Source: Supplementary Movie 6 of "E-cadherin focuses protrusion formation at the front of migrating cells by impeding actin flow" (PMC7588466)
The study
The authors film primordial germ cells (PGCs) migrating singly inside live zebrafish embryos. These cells move using blebs, a type of protrusion that depends on actin and myosin. The authors test what the cell-cell adhesion molecule E-cadherin does in this migration.

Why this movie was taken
It compares cell shape and actin in PGCs with normal or reduced E-cadherin function. After a title card, segments show PGCs from embryos given control morpholino (MO), from embryos given e-cadherin MO (lowers E-cadherin in PGCs and surrounding cells), and PGCs expressing DN E-cadherin (a dominant-negative W2A mutant, expressed in the PGCs); labels name the condition. The segment order is inferred from the caption; the last frame is DN E-cadherin. Green: LifeAct-EGFP (actin). Magenta: farnesylated mCherry (cell membrane). Embryos were 7-9 h post fertilization; ×63 objective, images every 0.5 s according to the methods. A clock in seconds is printed and probably restarts with each segment. Scale bar 10 µm.

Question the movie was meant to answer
Where and how often do protrusions form around the cell, and where is actin, in each condition?

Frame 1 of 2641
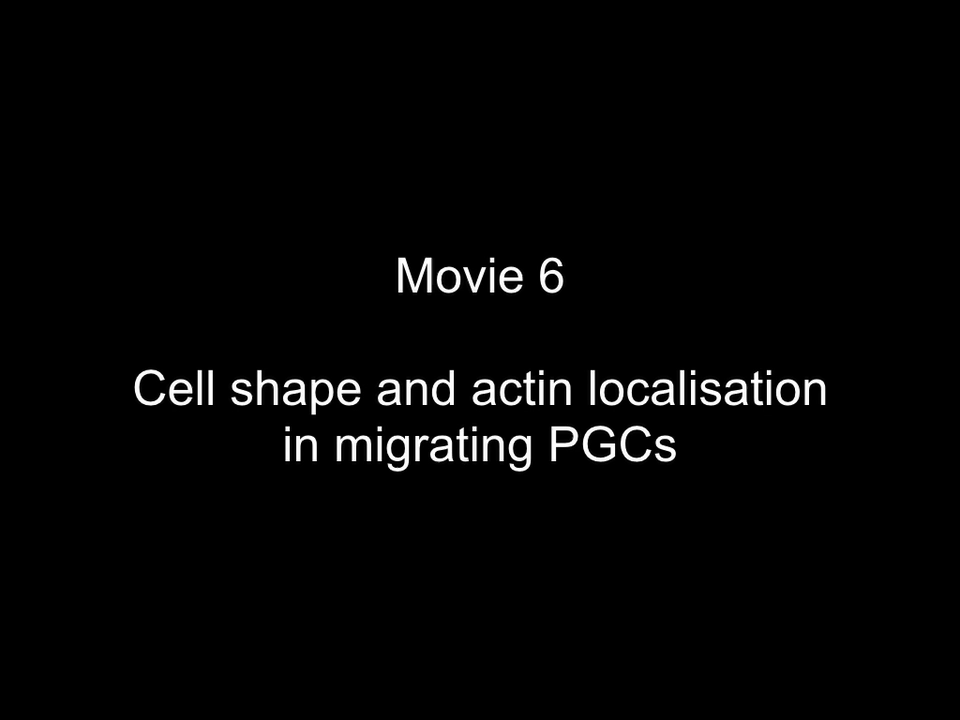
Zebrafish primordial germ cells are the precursors of eggs and sperm, and at 7-9 hours post fertilization they migrate one by one through the tissues of the gastrulating embryo, guided in other work by the chemokine Cxcl12a acting on Cxcr4b. They advance by blebbing: myosin contracts the cortical actin and raises pressure inside the cell, the membrane parts from the cortex or the cortex breaks, and cytoplasm inflates the bulge within seconds. A new bleb therefore starts with membrane and little actin, then rebuilds a cortex beneath it. Having both farnesylated mCherry on the membrane and LifeAct-EGFP on actin should let us separate those steps, and half-second sampling is fast enough to catch them.

Inflating a bleb does not by itself move the cell; force must also reach the surroundings. E-cadherin, linked through catenins to actin, is a candidate for that grip, and it might also influence where the cortex gives way. Lowering it in the PGCs and their neighbours, or blocking it with a dominant-negative form expressed in the PGCs, tests whether protrusions stay confined to one front and actin stays polarized.

No cell is visible yet: this frame is only the title card, so it tells us nothing about polarity, blebbing or actin.

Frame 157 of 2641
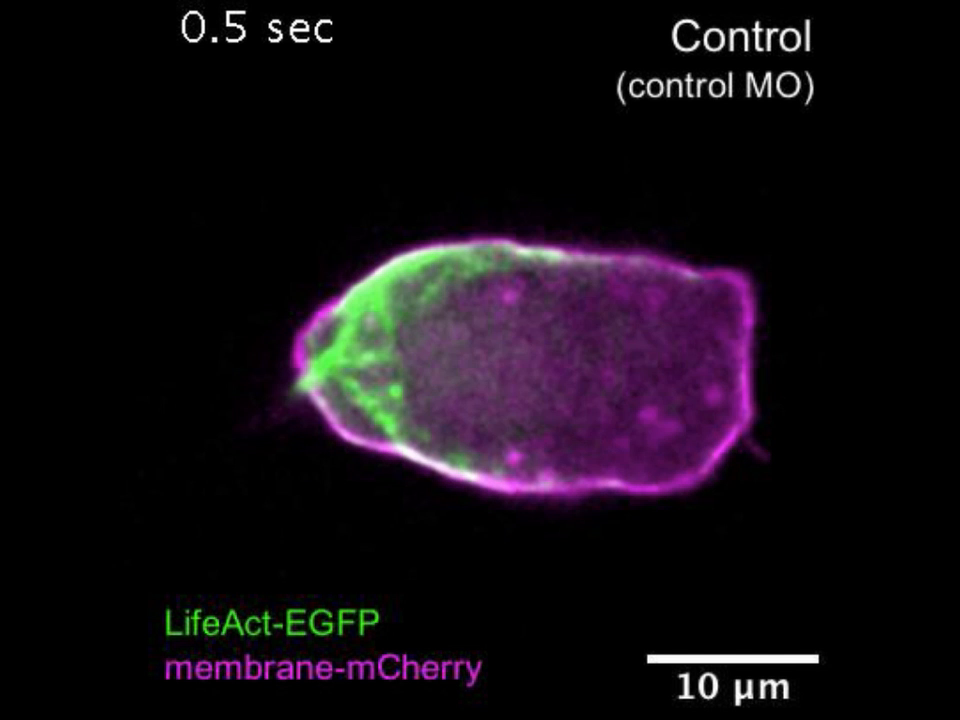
The control PGC has concentrated its actin at one end, which is probably its front. LifeAct is dense across the tapered end, thins along the flanks and is nearly absent from membrane at the blunt opposite end. At the tapered tip, membrane stands away from internal actin bands, leaving actin-poor pockets on either side. These are probably recent blebs, where cytoplasm pushed the membrane outward and left older cortex behind as "scars". The crossing bands suggest several blebs in succession, although actin brushes, described at the front of these cells in other work, could contribute.

With its adhesion presumably intact, this cell provides the reference: a body about 27 µm long, with a single actin-rich pole and no obvious blebs along its sides. The thin membrane strand at the blunt end may be a retraction fibre, which would fit a rear. A single time point cannot confirm direction, bleb frequency or actin flow; forward movement of the tapered end would support this assignment.

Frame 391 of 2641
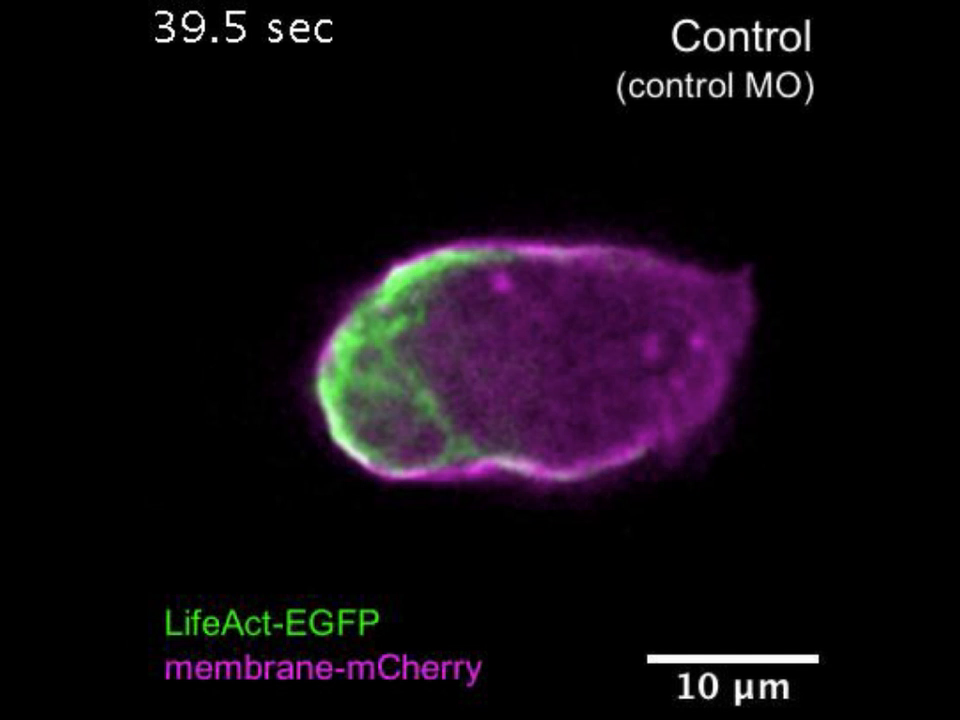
The control PGC is blebbing repeatedly, and every bleb seen comes from its actin-rich pole, which strengthens that pole's assignment as the front. By 14 s, membrane has lifted off the dense cortex on one shoulder, and LifeAct lines it over the next several seconds. Between 20.5 and 26.5 s a second bleb, about 7 µm wide, inflates on the opposite shoulder. Its membrane starts almost free of LifeAct, gains a thin rim by 33 s and a stronger one by 39.5 s, while the old cortex stays inside as a fading band. This confirms that at least some internal bands are bleb scars.

Actin probably polymerizes anew under the bare membrane as the detached cortex disassembles, resealing the front. The flanks and actin-poor end produce no clear blebs. That end's membrane grows hazy and its fibre disappears, and the pointed tip broadens and recedes slightly, but focus is probably drifting, so these changes say little about whether the cell advanced. What is clear is that inflation has reshaped the front.

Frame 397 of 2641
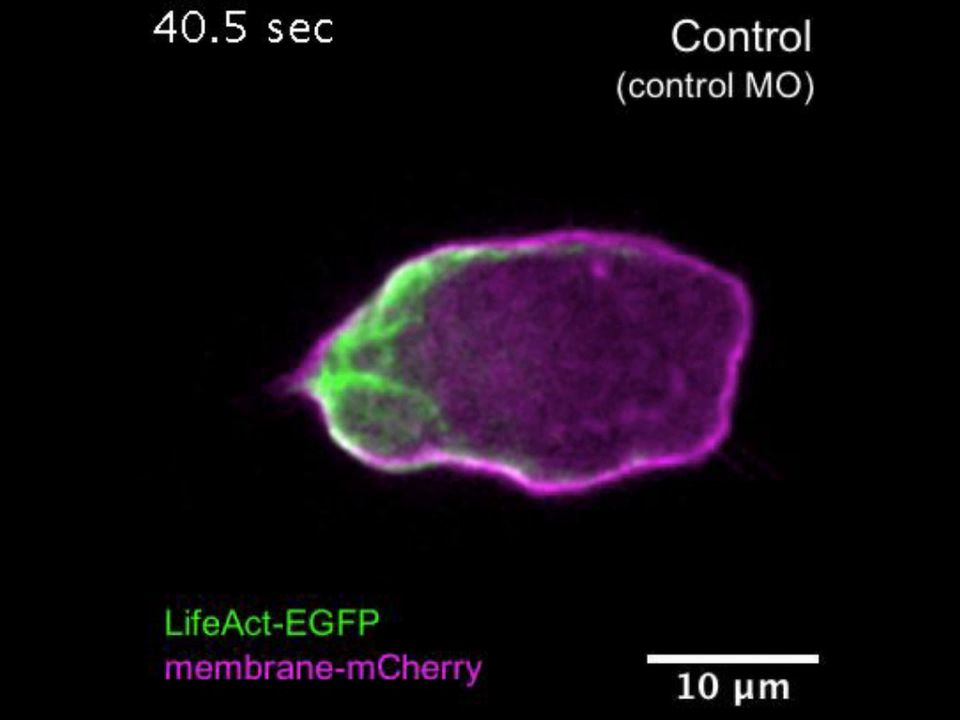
The PGC has probably not remodelled itself in this second; we are now seeing a different optical section through it. Within half a second the diffuse, obliquely cut membrane at the actin-poor end becomes a crisp line, the front regains its pointed tip, and the outline changes on every side together. A bleb would instead inflate locally over several frames.

This section still shows the same polarity. LifeAct is dense at the front, trails along the flanks and is nearly absent beneath the rear membrane, where faint membrane strands, possibly retraction fibres, persist. The front bleb now has an actin-lined rim while its old cortex still arches inside, so the new cortex is being built before the scar has fully gone.

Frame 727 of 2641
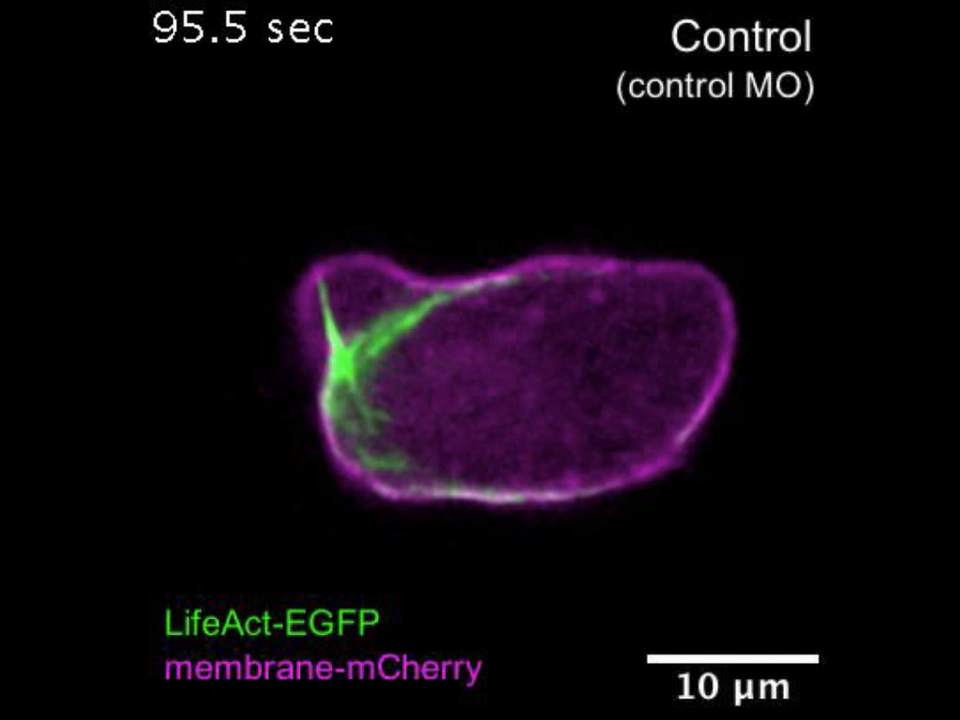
The control PGC completes another bleb cycle at its front and starts the next on one shoulder. By 59 s, membrane has bulged around a thick actin bundle at the tip, with little LifeAct beneath it and the old cortex as a band behind. As the front elongates, LifeAct lines its flank by 68 s and more of its rim by 77 s, while the scar thins. By 95.5 s a fresh bleb, about 6–7 µm wide, is again nearly bare.

The bundle spans the bleb to its membrane, and later a spike crosses the new bleb from a bright actin focus. Such structures may tether membrane or mark where neighbouring blebs meet, so not all front actin is scar; an edge-on cortical fold could look similar.

The front gains about 3 µm, then gives most of it back, while the rear shifts about 1 µm forward: little net progress. A small bulge at the rear corner at 86.5 s could be a minor bleb, but the front still dominates.

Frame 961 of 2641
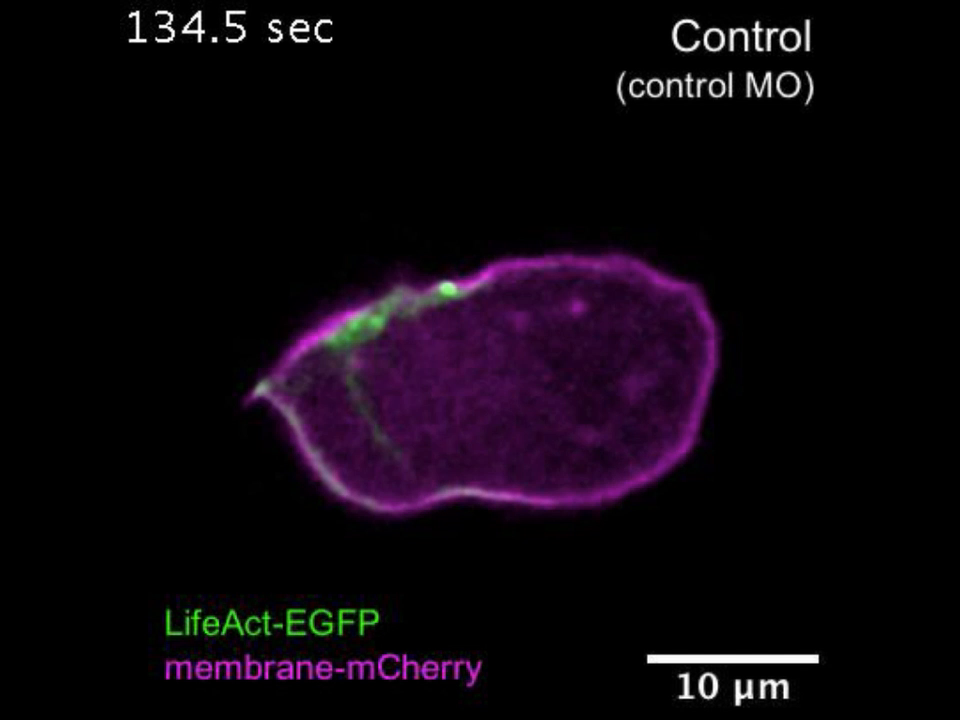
The control PGC passes the job of leading from one front shoulder to the other as each bleb matures. The first bleb gains a LifeAct-lined rim by 109–115.5 s while its scar fades, then flattens into the flank as its actin compacts. Its rebuilt cortex is probably contracting, and the pressure may help drive cytoplasm into the opposite shoulder, where membrane lifts off at 115.5 s and forms a broad, nearly LifeAct-free bleb by 121.5 s. The old cortex remains as a continuous arc, which thins as LifeAct lines the new membrane by 134.5 s, so this scar largely clears in about 20 s.

The actin spike reaches the membrane and continues outside in a thin projection, then shortens as the bleb flattens. That favours a filopodium-like bundle or anchored retraction fibre over a purely internal tether.

The pointed front ends 2–3 µm ahead and the rear follows by about 1 µm, suggesting modest progress, although the focal plane may contribute. The rear stays actin-poor, without a major bleb.

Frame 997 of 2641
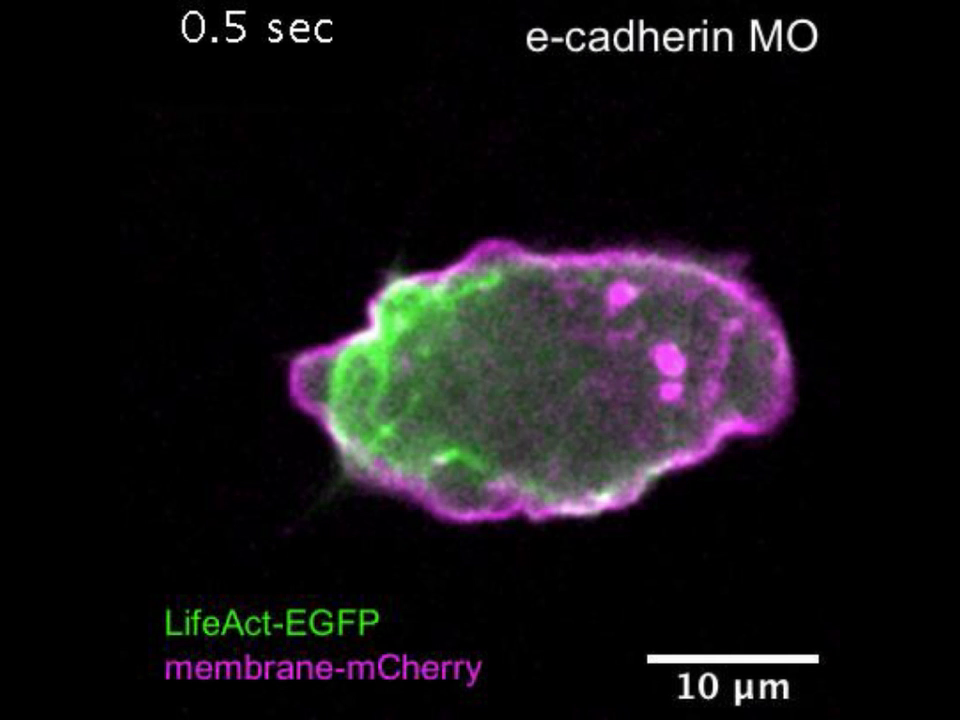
This is a different PGC, with E-cadherin lowered in it and its neighbours. It still gathers actin at one pole, so reduced E-cadherin has not abolished polarity here, but its blebs appear to be spread more widely. At the actin-rich pole, a small bleb about 3 µm wide protrudes beyond a dense LifeAct band and is itself nearly bare. Behind it, looped bands suggest several overlapping scars or folds of cortex. A flank bulge encloses an arc of LifeAct set well inside its membrane, the arrangement that marked detached cortex in the control, and a smaller actin-poor bulge lies on the opposite flank.

The opposite end forms a rounded lobe bounded inside by a membrane line, which could be a bleb neck or a fold. Weaker grip on neighbours might leave the cortex less stably organized, but one time point gives neither bleb frequency nor direction. The brighter cytoplasmic LifeAct may simply reflect expression level, and the bright membrane-mCherry bodies are probably internal vesicles.

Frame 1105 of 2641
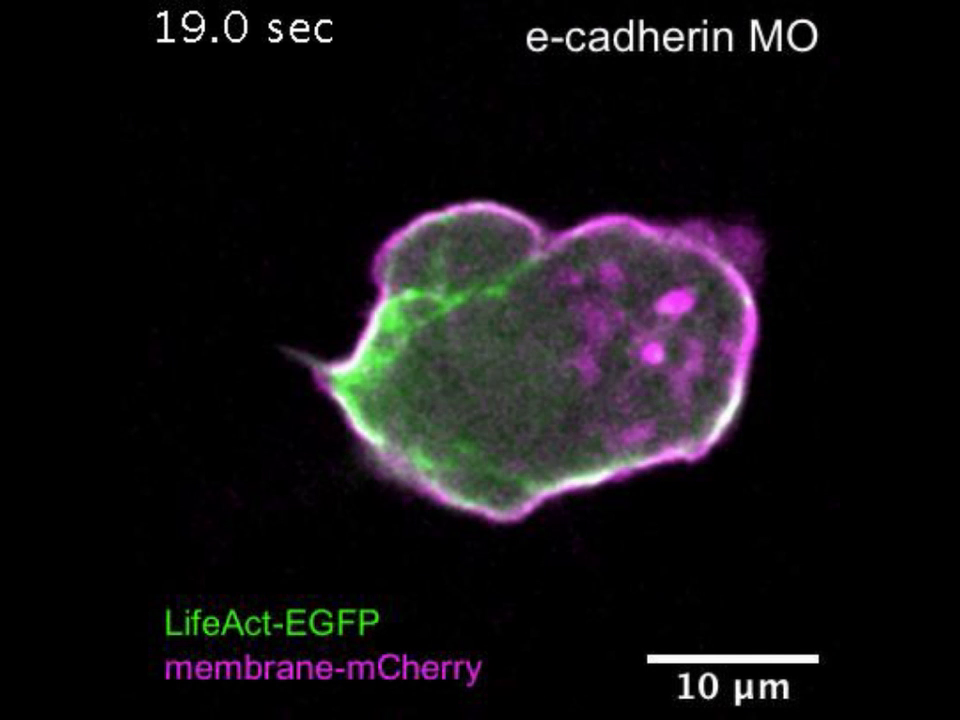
With E-cadherin lowered, this PGC puts its largest bleb out sideways instead of at the tip of its actin-rich pole, and it blebs along much of the same flank. The small flank bulge grows from about 4 µm wide at 4 s to 9–10 µm by 13 s, nearly LifeAct-free, over a continuous band of old cortex. LifeAct lines its rim by 15.5–19 s while the scar thins, so cortex rebuilding still works. Lower bulges rise further along that flank from 6.5 s, and the opposite flank's bulge exchanges its internal arc for a lined rim.

The lobe at the actin-poor end loses its internal membrane line and gains LifeAct from about 6.5 s, which favours a maturing bleb over a fold. Meanwhile the tip bleb shrinks to a point trailing a thin strand, probably a retraction fibre. The cell shortens from roughly 29 to 25 µm and widens, as if cytoplasm were redirected into lateral blebs. With both ends drawing inward, the actin-rich pole cannot yet be called a leading front.

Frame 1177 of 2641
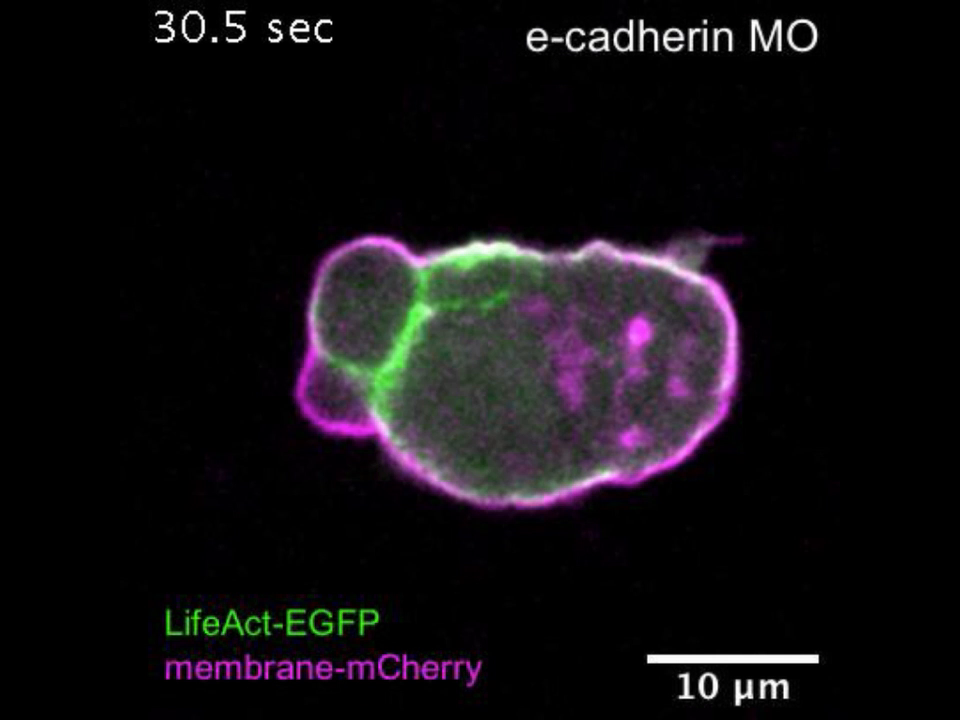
With E-cadherin lowered, this PGC now redirects blebbing from its flank to its actin-rich pole. The flank bleb's LifeAct-lined membrane is already sinking by 19.5 s, crumples from about 22 s and has dropped about 2 µm by 30 s, as expected if its rebuilt cortex is contracting, and the cell narrows by about 2 µm. A new bleb starts beside the old tip at about 20 s, just after the flank bleb begins to sink, reaches roughly 6 µm by 24.5 s, then slows at 7-8 µm. That order fits contraction helping to push cytoplasm into the new bleb, although timing alone cannot prove it.

Its membrane starts almost LifeAct-free, with a dense cortical band left behind at its base. By 30.5 s part of its rim has gained LifeAct, while a second, bare bleb of 4-5 µm has inflated beside it since 29 s. A faint LifeAct line separates them, probably the first bleb's new cortex.

The actin-poor end also shows a small round bleb at 23 s that shrinks to a thin projection. Both ends shift 1-2 µm toward the actin-rich pole, weakly favouring it as the front, though lasting advance is unproven.

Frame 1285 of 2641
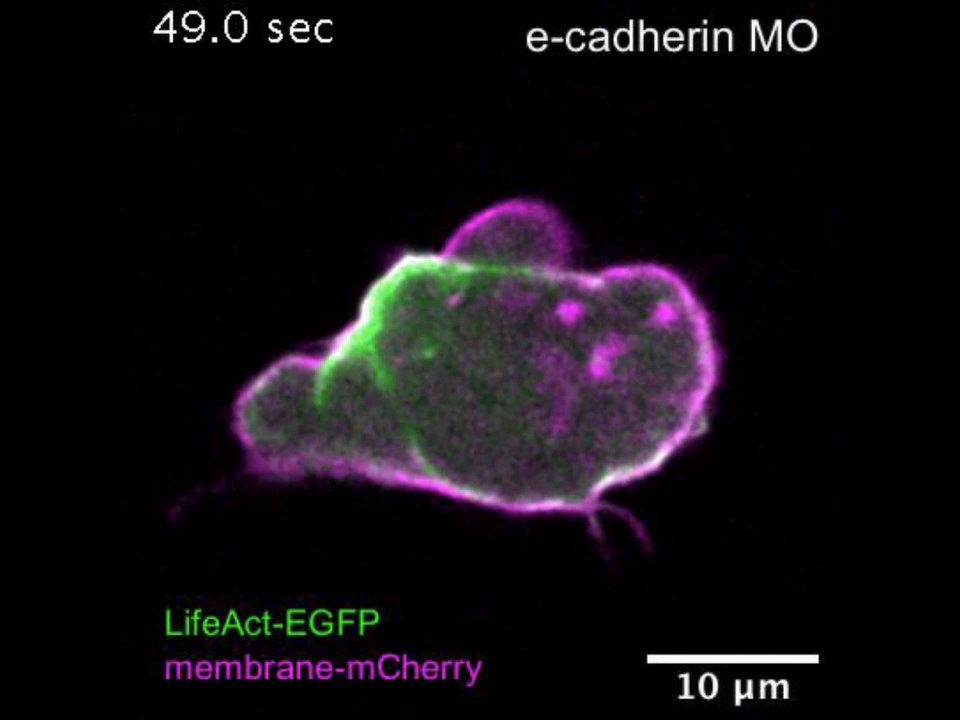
With E-cadherin lowered, this PGC retires one bleb at its actin-rich pole, extends another there, and reopens its flank to blebbing. The first bleb acquires a nearly complete LifeAct rim by 36.5 s. Its rim then thickens as it shrinks and merges into the body by 45.5 s, as expected if myosin contracts the rebuilt cortex. The old cortex at its base breaks into fragments over the same period: its LifeAct falls to half at about 40 s and to under a third by 47 s, roughly 27 s after the bleb began, not very different from the control's 20 s.

Meanwhile, blurred membrane beyond the second bleb spreads from about 32 s and resolves by 49 s into a lobe with a partly LifeAct-lined rim, so it probably grew out of plane before focus shifted. On the flank, a hazy patch at 45.5 s precedes a nearly bare bleb about 7 µm wide over intact old cortex.

The actin-poor end follows by about 1 µm, modestly supporting the opposite pole as front, but blebbing remains unconfined. Thin strands near that end may be retraction fibres newly in focus.

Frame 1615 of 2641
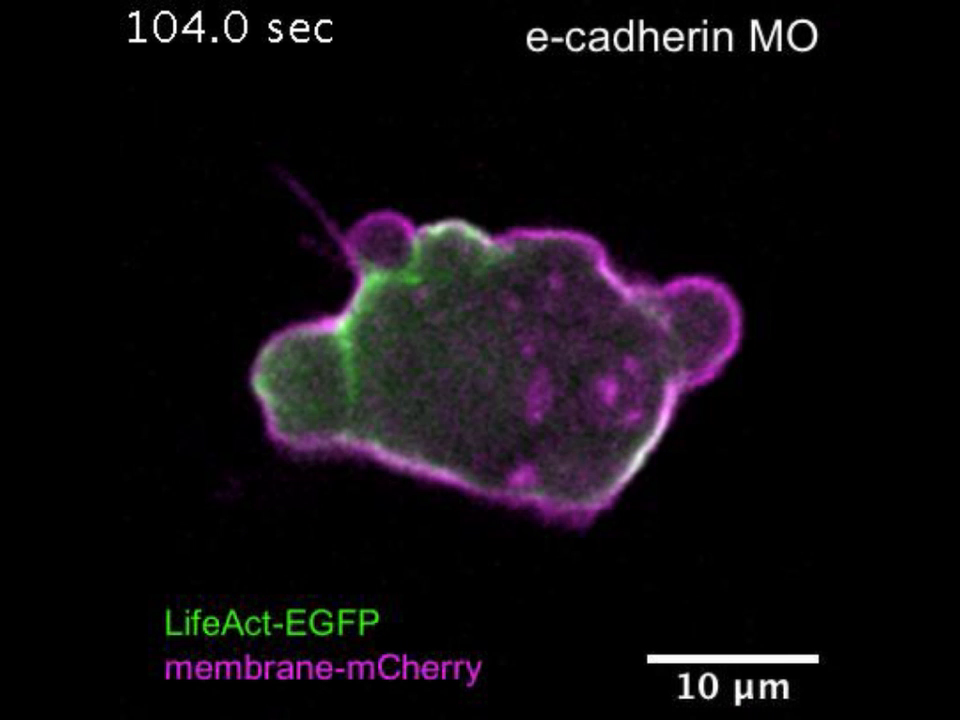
With E-cadherin lowered, this PGC keeps shifting pressure between competing bleb sites and makes no headway. As the tip lobe shrinks to a strand-trailing point, the flank bleb spreads, gains LifeAct and flattens by 76.5 s. A nearly bare bleb about 8 µm wide inflates on the neighbouring shoulder by 67 s. LifeAct lines it by 76.5 s, and it is absorbed into compact, bright cortex by 85.5 s. New bare blebs have by then appeared on the flank and at a corner of the actin-poor end (76.5 s), then at the tip (85.5 s). By 104 s the second flank bleb has shrunk into a lined bump, while new bare blebs occupy the flank beside it and the actin-poor end.

Cortex rebuilding and retraction therefore still work; what looks altered is where the cortex gives way. Weak anchorage probably lets actin and contractility fluctuate around the cell, although LifeAct cannot show myosin. The opposite flank stays lined and mostly quiet, so polarity is loosened rather than lost. The actin-poor end finishes farther out only because a bleb has inflated there; the cell's centre stays where it was 55 s earlier, so the earlier forward shift has stopped.

